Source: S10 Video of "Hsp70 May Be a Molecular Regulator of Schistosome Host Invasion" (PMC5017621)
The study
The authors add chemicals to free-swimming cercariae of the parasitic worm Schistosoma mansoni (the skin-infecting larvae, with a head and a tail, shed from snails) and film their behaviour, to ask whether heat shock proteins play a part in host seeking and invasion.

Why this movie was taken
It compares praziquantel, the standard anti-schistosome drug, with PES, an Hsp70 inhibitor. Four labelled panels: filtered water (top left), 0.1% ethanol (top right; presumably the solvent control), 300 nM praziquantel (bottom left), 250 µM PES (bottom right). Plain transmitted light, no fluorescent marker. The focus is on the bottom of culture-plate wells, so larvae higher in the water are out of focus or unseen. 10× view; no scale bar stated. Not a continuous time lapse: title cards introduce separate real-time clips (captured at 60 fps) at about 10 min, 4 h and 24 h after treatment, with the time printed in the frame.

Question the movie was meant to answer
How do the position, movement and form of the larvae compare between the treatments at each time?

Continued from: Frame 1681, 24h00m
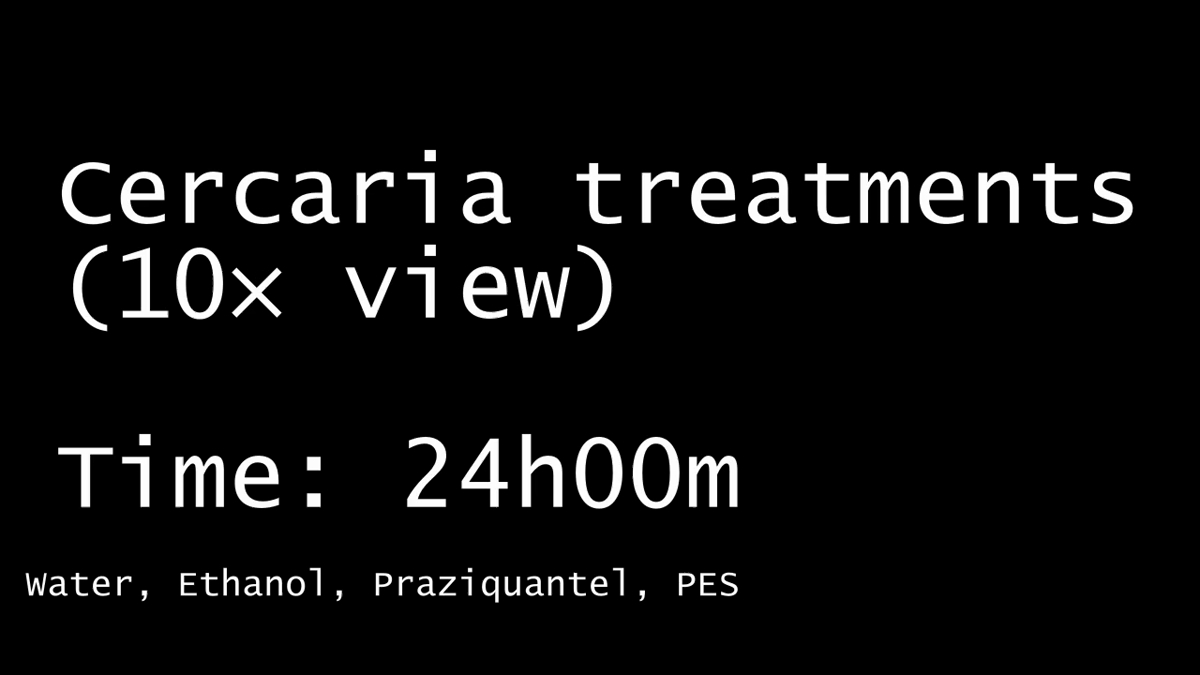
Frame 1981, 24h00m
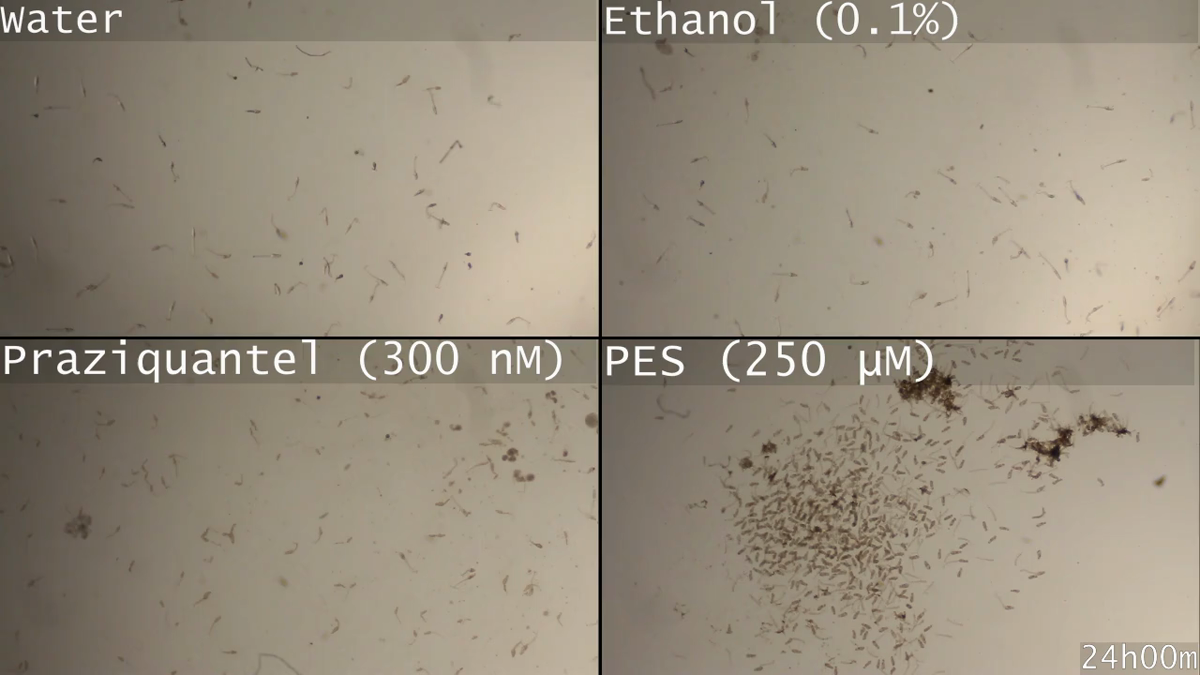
After a day the controls are settling too, so lying on the bottom no longer marks a drug effect by itself. Water and ethanol now show more cercariae in focus than in the earlier clips, about 60 each against 35 to 40, most with a slender tail still joined to the head, as expected if glycogen is running low but the body holds together. The two controls still match, which argues against slow damage by ethanol.

The praziquantel gathering has gone from this field, leaving scattered, pale, thin larvae. Many still carry a faint, narrow tail, while others are short bodies without a visible one, among small fragments and a few rounded, dark clusters. This looks more like wasting and breakdown, perhaps after surface damage of the kind praziquantel causes in adult worms (PMC6901322), than wholesale tail shedding.

PES larvae make a broad mass of short, dark, stiff-looking rods, mostly bodies without tails, with slender detached tails lying between them. The dark clumps beside them bristle with fine threads, so they are probably tangled tails with some bodies caught inside. The rods keep a firm outline, so the bodies have separated from their tails rather than dissolved; whether this was a shedding response or damage cannot be told. Movement cannot be judged from this first view, and fields may differ between clips.

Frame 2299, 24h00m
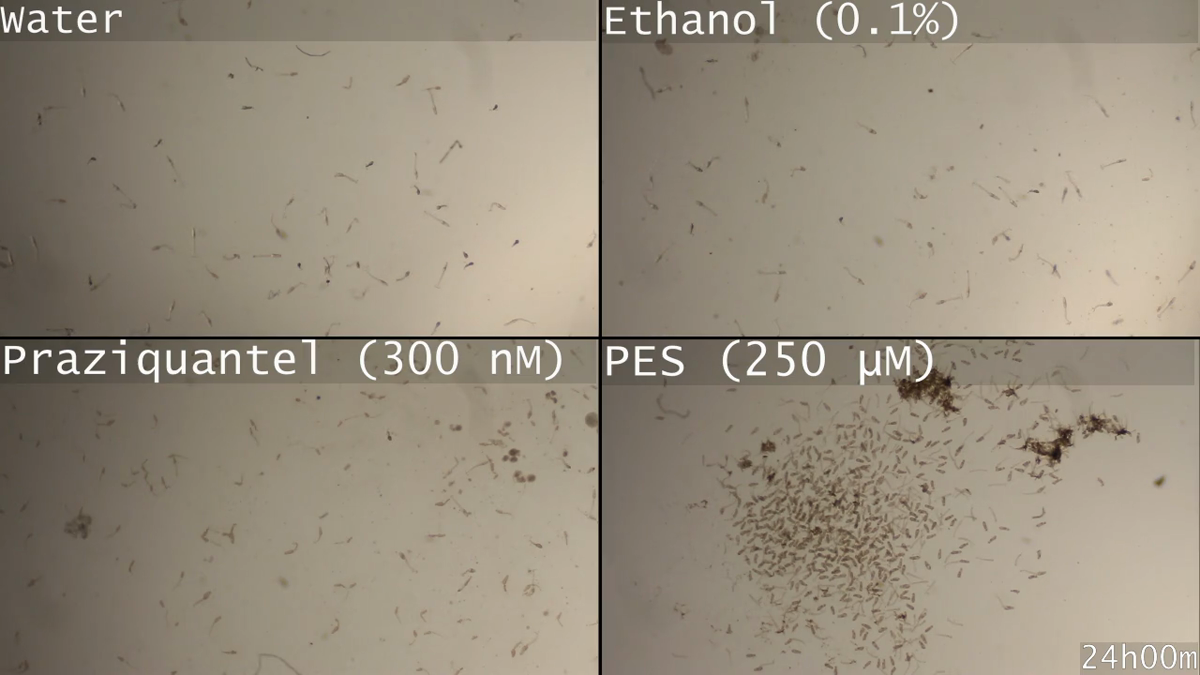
Praziquantel larvae have now lost most of the contraction seen at 4 h, so both drugs end in near-complete stillness by different routes. Almost all the pale, scattered praziquantel bodies keep their positions and angles, but about three of more than eighty still work their muscles: one dark, compact larva swings its head and tail round, and another near the edge bends and straightens. Prolonged calcium disturbance and unproductive writhing probably exhausted or killed most of them, though lasting paralysis would look the same; the few movers show that susceptibility varies.

The PES bodies show no clear bending or swimming, yet their mass is not fixed. Rods slide and turn slightly outward from its centre, most by less than a quarter of a body length, and the movement slows steadily, while many isolated bodies beyond the mass barely shift. A heap of inert bodies relaxing after the plate was disturbed would spread this way, so the movement is probably passive and is no sign of recovery. Death is likelier than reversible paralysis, but this does not tell Hsp70 failure from general toxicity.

Age alone does not explain this. In water and ethanol, darker, compact larvae still turn, change place or leave focus, while many pale, extended ones stay put, probably spent or dead. The controls are therefore declining as glycogen runs down, yet some keep working muscle and nervous control, which the drugged groups have largely lost.

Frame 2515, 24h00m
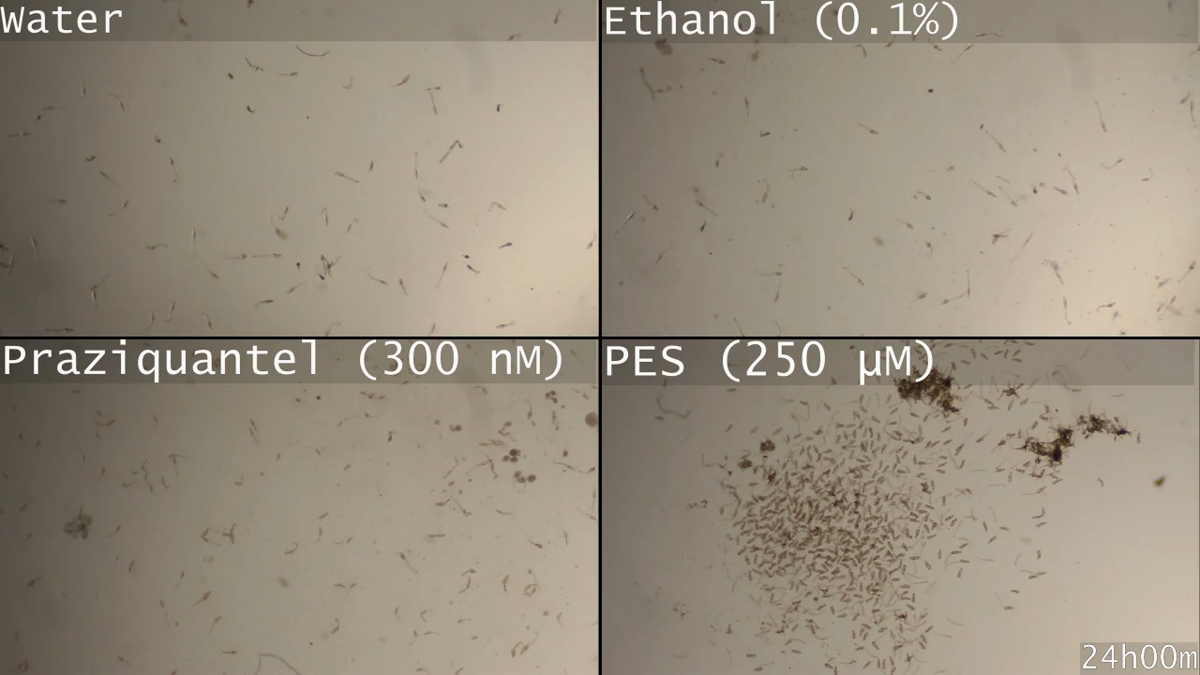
The surviving control larvae still drive head and tail muscle at 24 h, but many spend it turning or bending near the bottom rather than leaving. In ethanol, one compact dot tilts out into a slender larva almost in place, supporting the earlier reading that some dots are cercariae seen end-on, though a contracted body relaxing could look similar. Another larva nearby blurs and swings about one spot, probably beating while held by a sucker or too weak to lift off. Water larvae also turn or change place among fixed neighbours, so weakening with age, probably from falling glycogen, is uneven and not specific to ethanol.

The outward creep of the PES mass keeps fading, as expected of settling bodies and not of muscle at work, and its rods still show no clear bending. In praziquantel the same few survivors go on swinging or bending in place while nearly all others stay still. The longer record strengthens the case for death or lasting paralysis of most larvae in both drugs, without separating these or identifying PES's target. Because some slender control larvae still move, a pale, extended form alone should not be taken as death.

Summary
The cercaria is a non-feeding larva that swims in bursts on a muscular tail fuelled by stored glycogen, sinking between bursts. At 10 min, water and ethanol larvae were sparse on the bottom and mixed rest with movement, while praziquantel and PES larvae crowded there, still bending but gaining little travel. Praziquantel larvae clumped, many with knob-like heads, as expected if calcium entry disturbs contraction; PES larvae lay spread out and often curved.

By 4 h praziquantel larvae, mostly with tails, still writhed in a looser gathering, whereas PES larvae had almost stopped, and many had separated into short bodies and free tails beside a dense aggregate. At 24 h more control larvae lay on the bottom, probably because fuel was falling, yet some still moved. Praziquantel larvae were scattered, pale and nearly all still, many with faint tails. PES was mostly a mass of tailless bodies that crept outward ever more slowly, probably passively, near mats of tangled tails. Both drugs thus ended in near-stillness, PES sooner. Death and lasting paralysis remain unseparated.

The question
The movie answers it partly. Position and movement are clear: about 35 objects were in focus in each control at 10 min but over 100 in each drug, nearly all drugged larvae moved then, and by 4 h most praziquantel objects still moved but fewer than one in ten PES objects did. At 24 h about three of more than eighty praziquantel objects moved, against roughly four or five in ten in the controls. Form is also answered for PES: detached tails and tailless bodies are visible at 4 h and 24 h. Counts are rough because clumped larvae merge. Larvae higher in the water are unseen, and loading and fields may differ. Ethanol is probably not the PES solvent, so the matching DMSO control lies in other movies of the study. Hsp70's role cannot be judged from this movie.

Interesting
1. PES bodies and tails separate by 4 h, and the bodies keep a firm outline. This could be toxic breakage or a shedding programme like that of skin entry; in a companion movie human skin lipid gave similar tailless bodies and free tails within 1 h. Confidence is high for tail loss, low for cause. Test with viability dyes and markers of transformation such as glycocalyx loss.

2. PES disturbs posture within 10 min, before stillness develops. An early effect on signalling, membranes or energy supply could precede slower protein damage. I am fairly sure of the timing, unsure of the mechanism. Test with washout, ATP measurements, a chemically unrelated Hsp70 inhibitor and Hsp70 knockdown if feasible.

3. Praziquantel larvae clump at 10 min, loosen by 4 h and are scattered by 24 h. Entangled contracting tails or sticky gland secretions could hold them at first, though water flow or different fields could explain it. Confidence is low. Test by tracking whole wells without disturbance, staining secretions and blocking calcium entry.

